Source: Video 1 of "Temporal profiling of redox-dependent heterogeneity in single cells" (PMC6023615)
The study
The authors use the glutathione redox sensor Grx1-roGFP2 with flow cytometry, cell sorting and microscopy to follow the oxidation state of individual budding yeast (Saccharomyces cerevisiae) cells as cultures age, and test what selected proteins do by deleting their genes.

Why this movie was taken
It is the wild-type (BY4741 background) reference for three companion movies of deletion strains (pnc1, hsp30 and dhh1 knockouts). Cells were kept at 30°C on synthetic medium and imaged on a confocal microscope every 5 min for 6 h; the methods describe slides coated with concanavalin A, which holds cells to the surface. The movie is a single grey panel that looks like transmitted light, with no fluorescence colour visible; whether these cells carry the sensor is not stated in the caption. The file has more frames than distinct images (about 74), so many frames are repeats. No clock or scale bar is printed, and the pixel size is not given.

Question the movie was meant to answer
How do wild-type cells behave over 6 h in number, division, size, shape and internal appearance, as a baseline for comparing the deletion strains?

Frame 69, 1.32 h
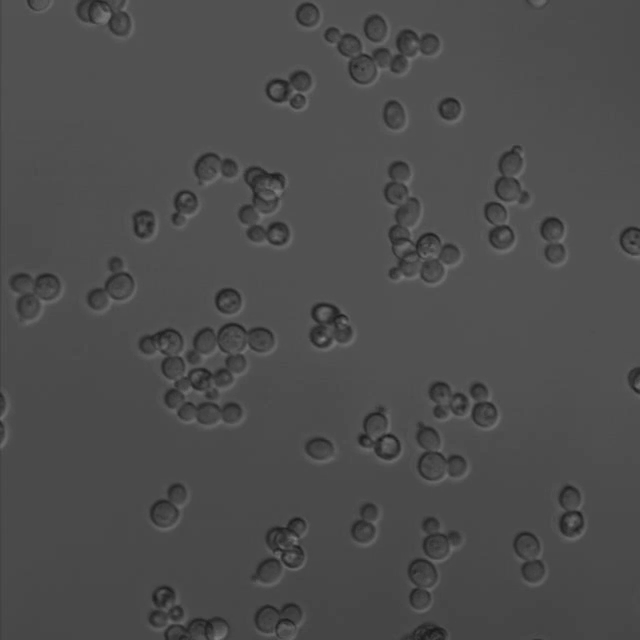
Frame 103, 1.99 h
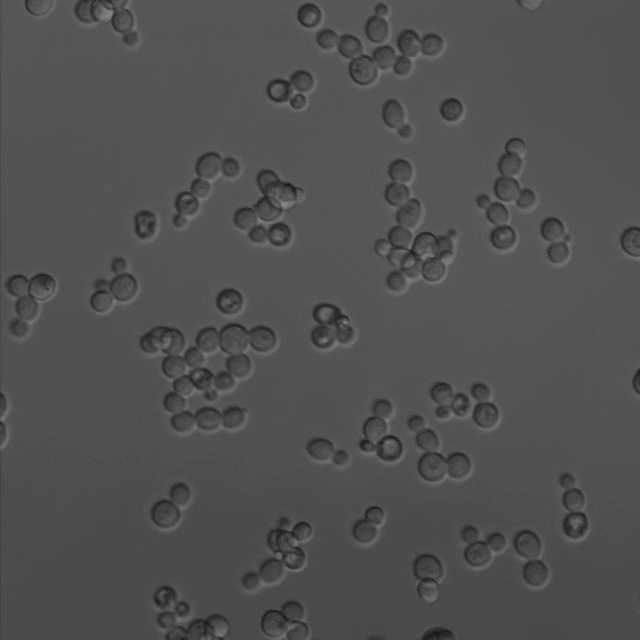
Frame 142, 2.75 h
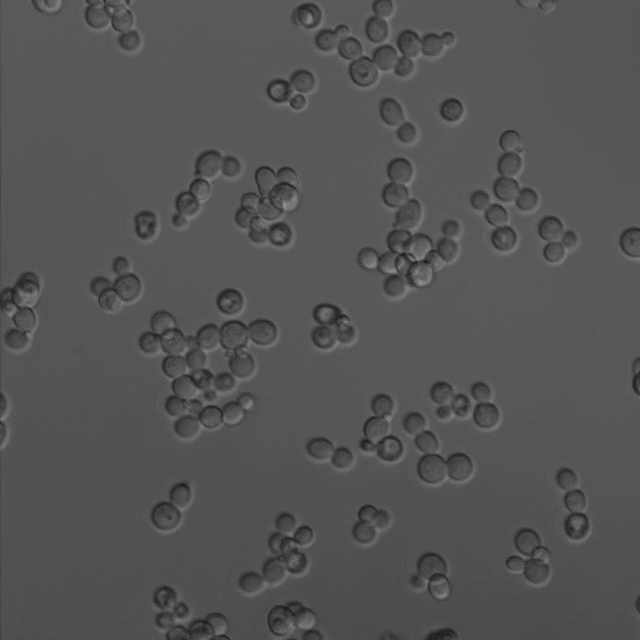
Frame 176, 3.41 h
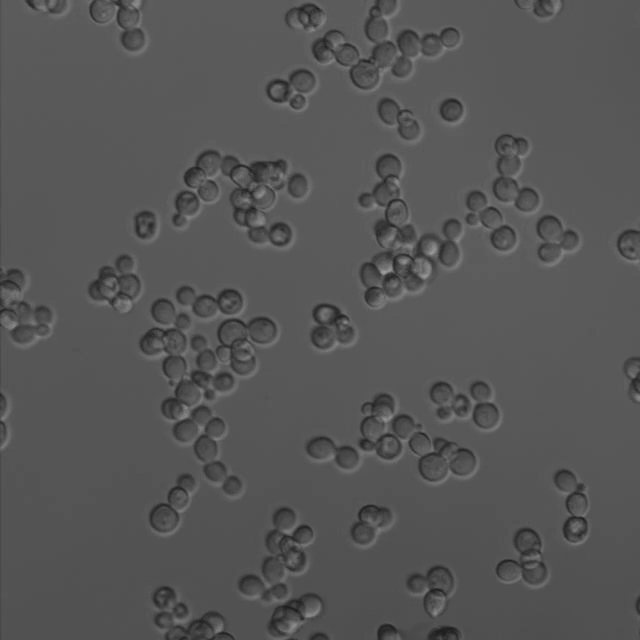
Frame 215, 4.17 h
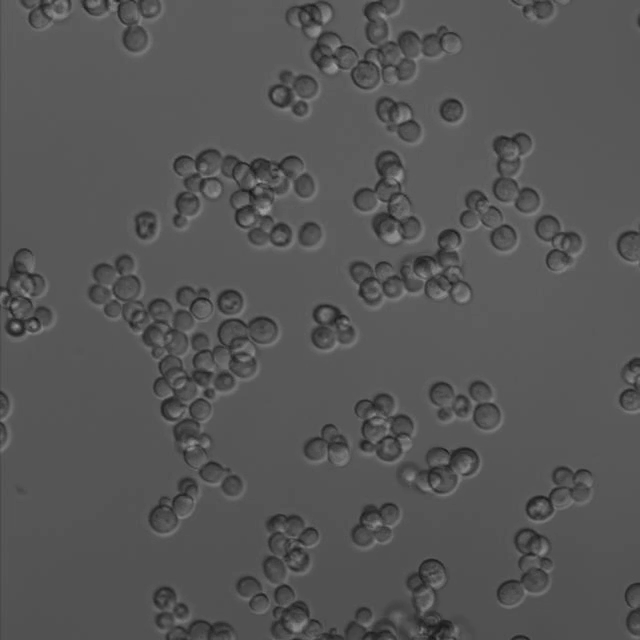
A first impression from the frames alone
Many attached partners place a bud at the pole facing away from their neighbour, unlike the strict axial pattern expected of haploids. Seen: nubs appear at the free end at about 1.2-1.3 h (right-hand chain, oval lower-right partner, right-edge pair), about 2.0-2.4 h (end of the row below the left cluster), about 2.75-2.9 h (lower-left pair) and 4.44 h (row-of-three partner). Known: BY4741 is a haploid background, and haploids normally bud next to the last division site, so a daughter's first bud should lie near her birth junction. Other families here do bud at the junction, so both patterns coexist in one field. Inference: cells that waited long in G1 or came from an older culture may have lost the transient axial landmark and fallen back on a distal site; budding position might then report each cell's recent dormancy. The main alternative is that some touching cells are not mother and daughter, or are seen in misleading projection. The earlier notes cited only the axial cases.

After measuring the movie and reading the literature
Starting yeast daughters bud away from their neighbours
In 10 of 11 scored pairs, the smaller yeast cell already attached at the start of the film put its first new bud at the end facing away from its partner, which matches published behaviour of haploid yeast leaving starvation, although starvation as the cause was not tested here.

First, what could not be tested or came out against the claim. Unstained film cannot show birth scars or landmarks, there is no log-phase control, and a link to dormancy or redox state could not be tested. When I scored presumed mothers in the starting pairs, only 1 of 6 budded opposite its partner; three were lateral and two at the junction. The claim is therefore confined to the smaller, attached partners.

Haploid yeast normally bud beside the last division site. In this film, 10 of 11 scored wild-type partners attached at time zero put their first bud at more than 120 degrees from their neighbour, against about 40% if they merely avoided it. All six cells named by the first reader are real buds that keep growing, and no splice fakes them. Scores are hand-read, unblinded and limited to readable cells; mother-daughter relation is inferred from size and contact.

Cells born on camera give a partial control. None of five showed its first nub at the free pole; all five nubs lay at the junction with the mother. Some may be the mother's next bud, so this shows absence of distal first buds more firmly than axial budding by newborns.

Starting partners in the companion films do the same in 3 of 4 (pnc1), 4 of 5 (hsp30) and 1 of 2 (dhh1), so it is not confined to wild type; three of those eleven were not distal.

The paper calls BY4741 haploid and says the deletion strains were grown to 48 h before imaging, but Methods describe overnight growth and dilution. Whether the wild-type cells were truly starved is thus uncertain. Bud position is absent from the text found and from Figures 3, 7, 9, 10 and 7-supplement 2. Figure 7B shows a wild-type pair resembling the oval pair here, without its later bud.

A 2008 study using BY4741 states that haploid cells leaving quiescence bud, in the vast majority, at the distal pole, daughters and mothers alike, citing papers from 1992 and 1995. Growing S288c cells are predominantly axial. My daughters agree with it; my mothers do not.

Conclusion: a real observation; starvation exit is the best explanation at about 70-75%, inferred and already known for daughters. Mixed bipolar-like budding remains the main rival. The idea that bud site reports each cell's dormancy is unsupported, since partners budding at about 1.2 h and 4.4 h were both distal.

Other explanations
1) Mixed or bipolar (diploid-like) budding (about 10%): distal first daughter buds with mixed mother sites (1 distal, 3 lateral, 2 proximal of 6) are what bipolar cells could show; against it, haploid is stated and 0 of 5 newborns were distal, but junction nub ownership is uncertain. 2) Weak axial budding of this strain even in growth (about 5%): same evidence; PMC9130263 found S288c predominantly axial. 3) Steric outward bias (about 5%): predicts 40% above 120 degrees, seen 91%; mothers and newborns not outward. 4) Unrelated neighbours or projection (about 5% for the set, plausible for single cells in clusters): pairs stay joined for hours. 5) Filamentous unipolar growth (about 1%): no elongation, and 0 of 5 newborns distal.

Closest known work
PMC2440520 (opened): wild type BY4741 after 7 days in YPDA; on quiescence exit the vast majority of daughters and mothers bud at the distal pole; 97% of daughters in a formin mutant; cites Chant and Pringle 1995 and Madden and Snyder 1992. Same: strain background and distal first bud of daughters. Different: scar staining, longer starvation, and mothers also distal, which is not seen here (1 of 6). PMC9130263 (opened): S288c predominantly axial in growth. PMC10617600 (opened): axial landmark is transient. PMC5697893 (opened): model of budding patterns. Chant and Pringle 1995 (PMC2120437) was unavailable and not read. Left as new: at most a daughter-only pattern with junction-side newborns, on small and ambiguous counts.

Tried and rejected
Splices or repeats faking nubs (none). Transient nubs (they grow). Random placement with blocking (rejected for starting partners). WT-only pattern (not so). Extending the claim to mothers (rejected, 1 of 6). Automatic segmentation was not attempted.

